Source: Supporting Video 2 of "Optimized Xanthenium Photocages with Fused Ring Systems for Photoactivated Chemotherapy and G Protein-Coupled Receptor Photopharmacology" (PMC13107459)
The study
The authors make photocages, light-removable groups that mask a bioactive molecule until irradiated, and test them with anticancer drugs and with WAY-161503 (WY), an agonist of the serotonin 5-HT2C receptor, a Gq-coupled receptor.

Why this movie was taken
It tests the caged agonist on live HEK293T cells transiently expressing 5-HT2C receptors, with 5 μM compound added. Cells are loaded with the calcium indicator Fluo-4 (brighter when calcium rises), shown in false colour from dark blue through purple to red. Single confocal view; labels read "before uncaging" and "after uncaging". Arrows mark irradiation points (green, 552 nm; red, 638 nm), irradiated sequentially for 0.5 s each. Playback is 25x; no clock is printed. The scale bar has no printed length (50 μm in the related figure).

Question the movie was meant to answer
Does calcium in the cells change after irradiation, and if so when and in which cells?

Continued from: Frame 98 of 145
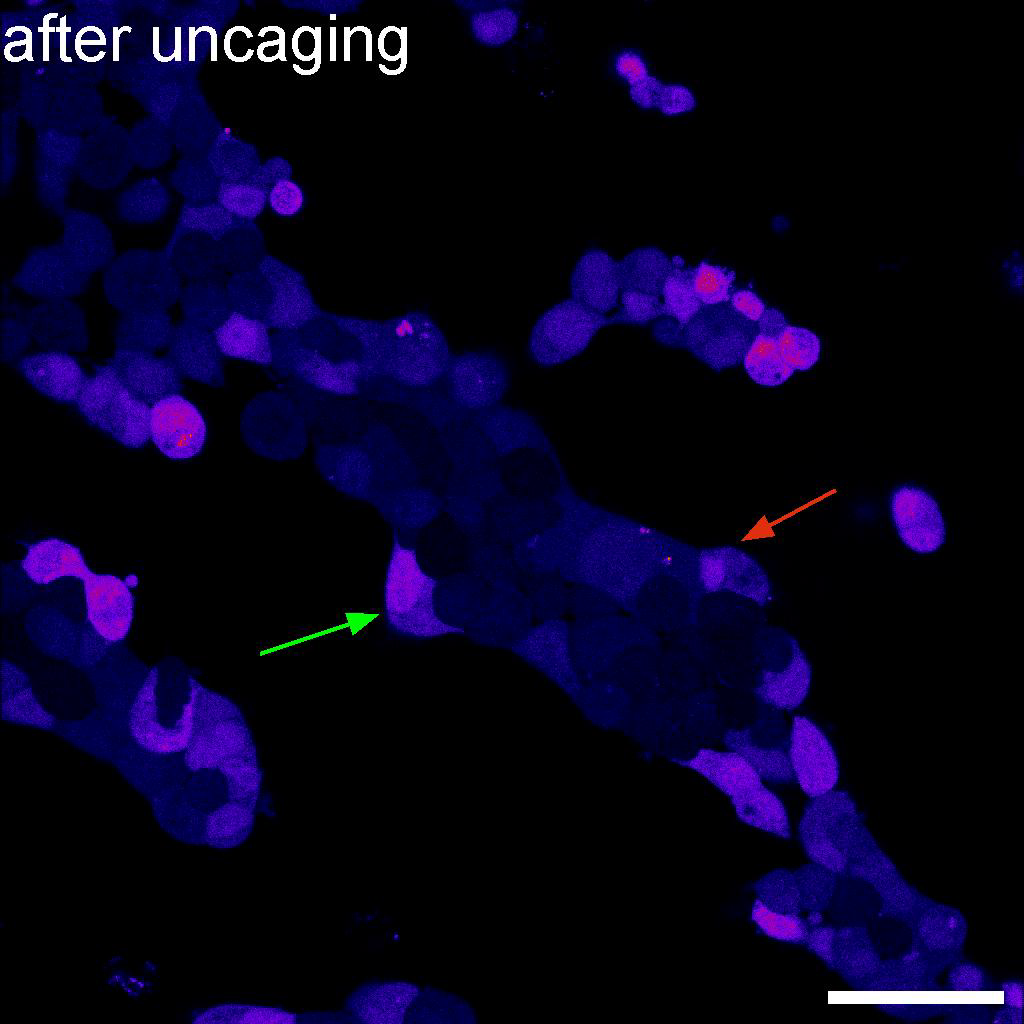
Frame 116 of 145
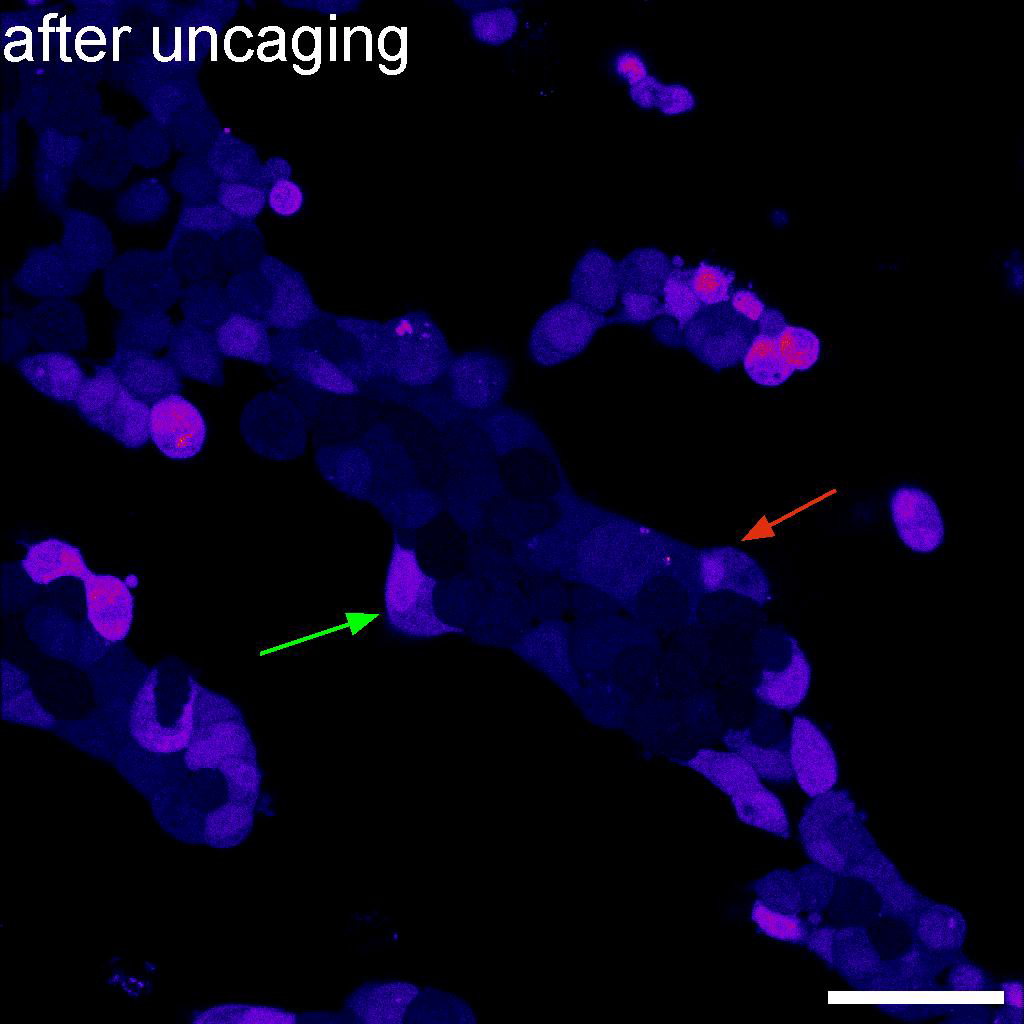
The cell at the 552 nm point continues its slow recovery: Fluo-4 fades a little further in both its probable nucleus and its cytoplasm, with no renewed rise. Its calcium has not returned to the pre-pulse level, so clearance probably still only slightly exceeds release or entry. Lingering agonist or slowly closing store-operated channels could account for such a long tail.

The cell at the 638 nm point passes its second crest and has only just begun to ease, so the two target cells remain on different time courses. With one cell per wavelength, that difference may reflect receptor level or dose as much as the wavelength. Between the points, the cell that had risen weakly beyond the first responder now starts to fall back.

The angular cell farther up the strand falls below its level just before uncaging, completing its transient, and a cell above it also dims. The crescent-shaped cell below the 638 nm point brightens by about a fifth, reversing part of its earlier fall, and two cells far from both targets brighten as well. These scattered, opposing changes fit spontaneous calcium shifts or small focal changes better than spreading agonist, because they follow neither distance from the targets nor the time of the pulses.

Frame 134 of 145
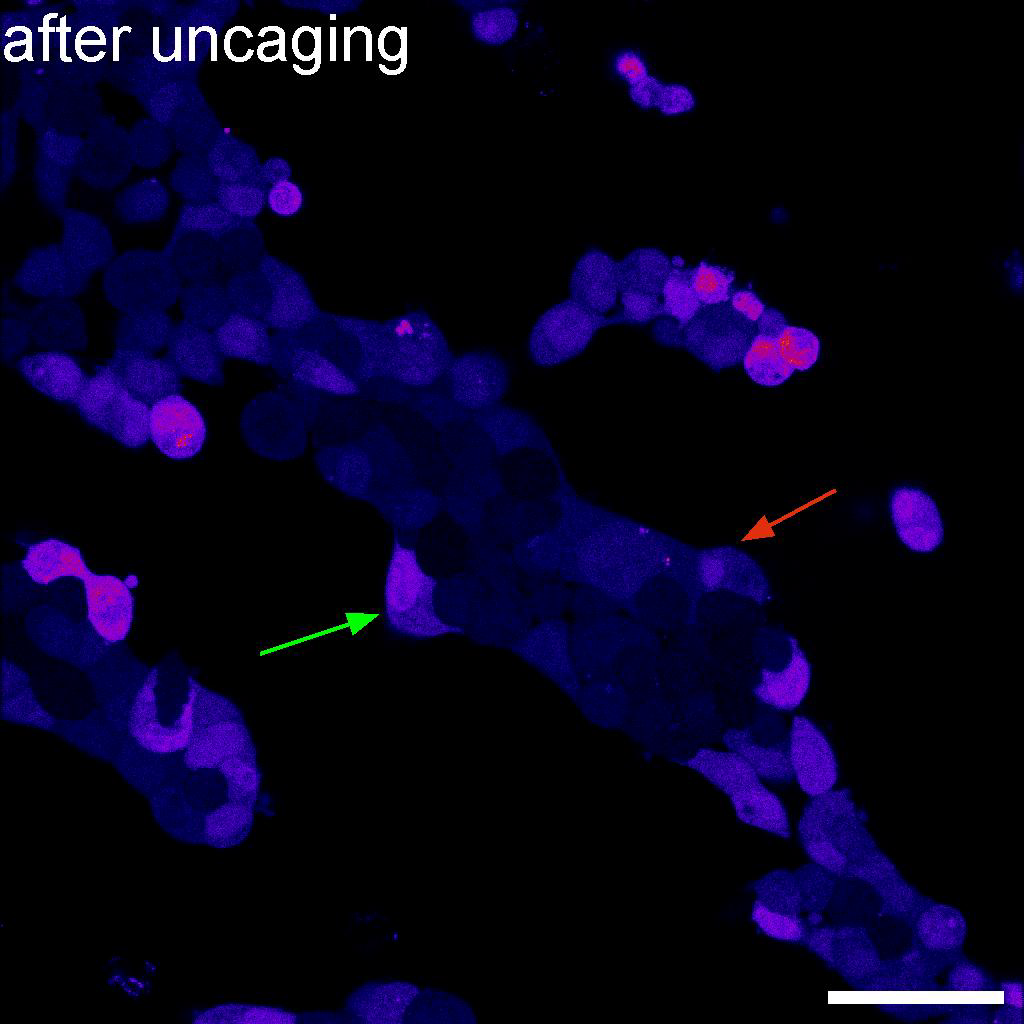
The cell at the 638 nm point lowers its calcium again: after its second crest, Fluo-4 fades gradually in its probable nucleus and cytoplasm, to about half of its original rise. Its course is therefore two slow humps rather than a delayed copy of the 552 nm cell's single decay. A rise that falls, recovers and falls again fits fluctuating receptor-driven release better than a permanent light-induced leak, and the steady large cell beside it argues against focal drift.

The 552 nm cell hardly changes now: it keeps a little over a quarter of its rise, so pumps and residual entry or release are probably close to balance. The weakly raised cell between the points continues back towards rest.

The crescent-shaped cell below the 638 nm point brightens further in the first half, then holds. Near the far lower end of the strand one bright cell dims while a neighbour brightens. Because these changes run in opposite directions long after the pulses, they are probably independent of the agonist. Most dim cells between the two points still show no response.

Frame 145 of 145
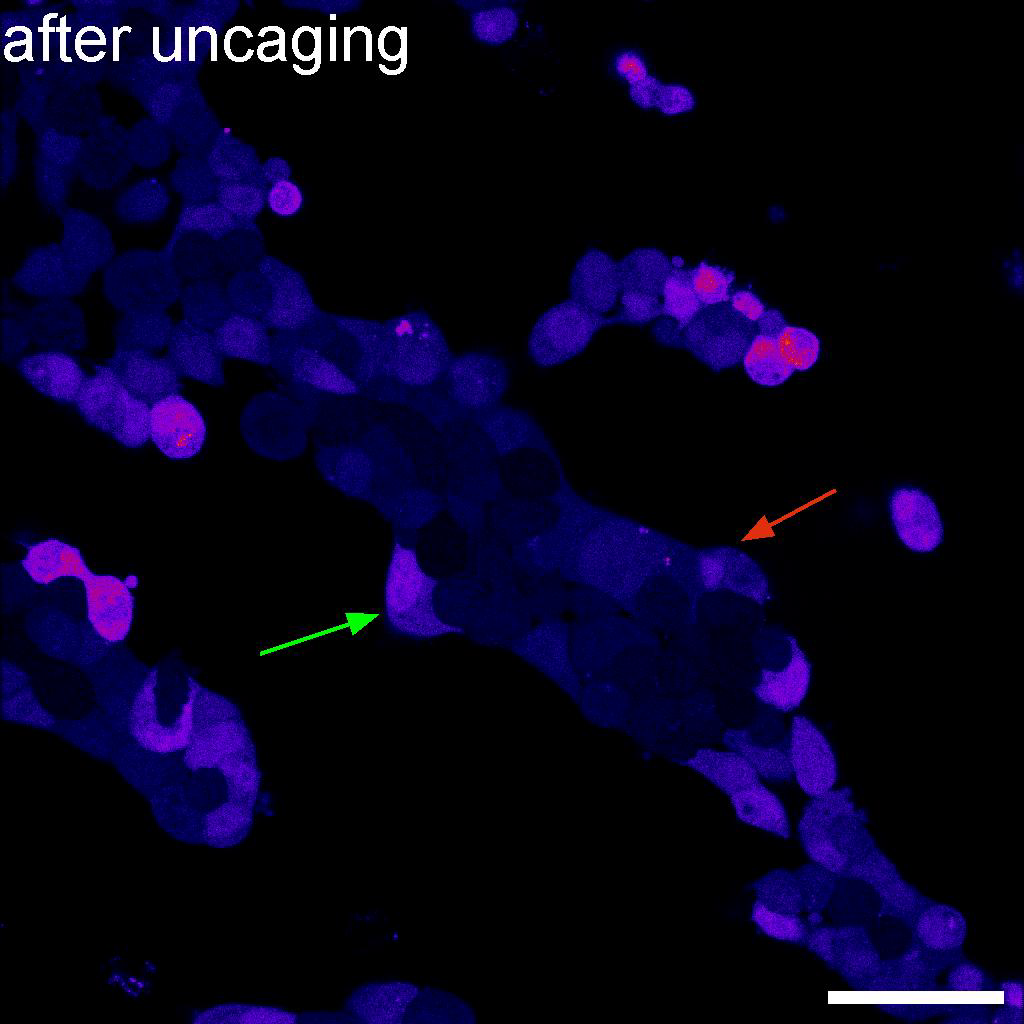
The system ends close to a steady state: no cell starts an abrupt new calcium response, and neither target cell returns to rest. The 552 nm cell holds about a quarter of its rise, easing only marginally, so calcium removal and residual entry or release are nearly balanced. The cell at the 638 nm point stays at about one and a half times rest; its nuclear signal stops falling and its cytoplasm brightens slightly again in the last frames, which might be the start of a third small hump.

Over the whole movie, calcium rose quickly and strongly in the cell at the 552 nm point, and more slowly and weakly, in two humps, at the 638 nm point. Between them, a thin cytoplasmic crescent and then a cell beyond it rose and fell in turn, while most other cells stayed dim. That locality fits light-released agonist acting on receptor-bearing cells near each target and spreading a short way. Showing that the receptor is responsible would need the same pulses without caged agonist, without receptor, or with a 5-HT2C blocker, and comparing the wavelengths would need more cells.

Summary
These HEK293T cells sense WAY-161503 through 5-HT2C receptors. Known signalling runs through Gq, phospholipase C and IP3 to calcium release from the endoplasmic reticulum, which Fluo-4 reports. With the agonist caged, both target areas stayed near baseline through frame 25, although a few cells elsewhere drifted. By frame 26 the cell at the 552 nm point had abruptly raised its calcium. The signal climbed to about three times rest near frame 36, then fell slowly, and a quarter of the rise remained at frame 145. Pumps were probably working against waning signalling and calcium entry. The cell at the 638 nm point rose more slowly, to just under twice rest near frame 60, dipped near frame 80, rose again near frame 98 and fell by frame 134. Between the points, a thin crescent of cytoplasm doubled its signal near frame 50, and a cell beyond it rose by about 40% near frame 74. Most other cells there stayed dim, so no wave crossed the whole cluster. Times are frame numbers because no clock is shown, and 25x playback alone does not give seconds per frame.

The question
Yes, calcium changes after irradiation, but the movie answers the question only partly. When and where is clearest for the cell at the 552 nm point: it is quiet at frame 25, raised at frame 26 and brightest near frame 36. The cell at the 638 nm point rises less, seen by comparing frames 26 and 62. Two sites near the first responder follow it, the nearer one first. The cause is less certain. The locality fits uncaged agonist, and in earlier work with another caged form of WAY-161503, uncaging light without the compound raised no calcium in HEK293T cells (PMC10557072), but that control is not in this movie and used a different laser line. Some distant cells also change. The field is stretched by about 1% between frames 25 and 26, so the recording was probably interrupted there, and delays after each flash cannot be measured. One target cell per wavelength cannot establish a wavelength difference; in the study's companion movies, cells at 638 nm points also respond, one of them about threefold.

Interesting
The thin crescent beside the first responder (about 30 μm away if the bar is 50 μm) and the cell beyond it (nearly 50 μm) peak in order of distance, later and weaker. Diffusing agonist would do this, but so could IP3 or calcium passing through gap junctions, which HEK293 cells form from their own Cx43 and Cx45 (PMC11346430) (moderately sure of the order, unsure of the route). Repeating the pulse under flow, and with a gap-junction blocker, would separate these.

The cell at the 638 nm point makes two slow humps about 40 frames apart that the cell beside it does not share, perhaps a slow IP3-driven oscillation at a low agonist dose (low confidence from two humps). A series of known free-agonist doses would show whether low doses oscillate and high doses give one long peak.

The angular cell up the strand brightens before uncaging, climbs much faster afterwards, peaks near frame 54 and ends about 30% below its pre-pulse level. It lies farther from the 552 nm point than many silent cells, so spontaneous activity is as likely as agonist (uncertain). Recording without light pulses, with and without a 5-HT2C blocker, would test this.

The strong responder started brighter than its dim neighbours. Those that stay silent may lack receptor, or hold too little Fluo-4 to report calcium (uncertain). A tagged receptor, followed by free agonist and then ionomycin, would separate these explanations.

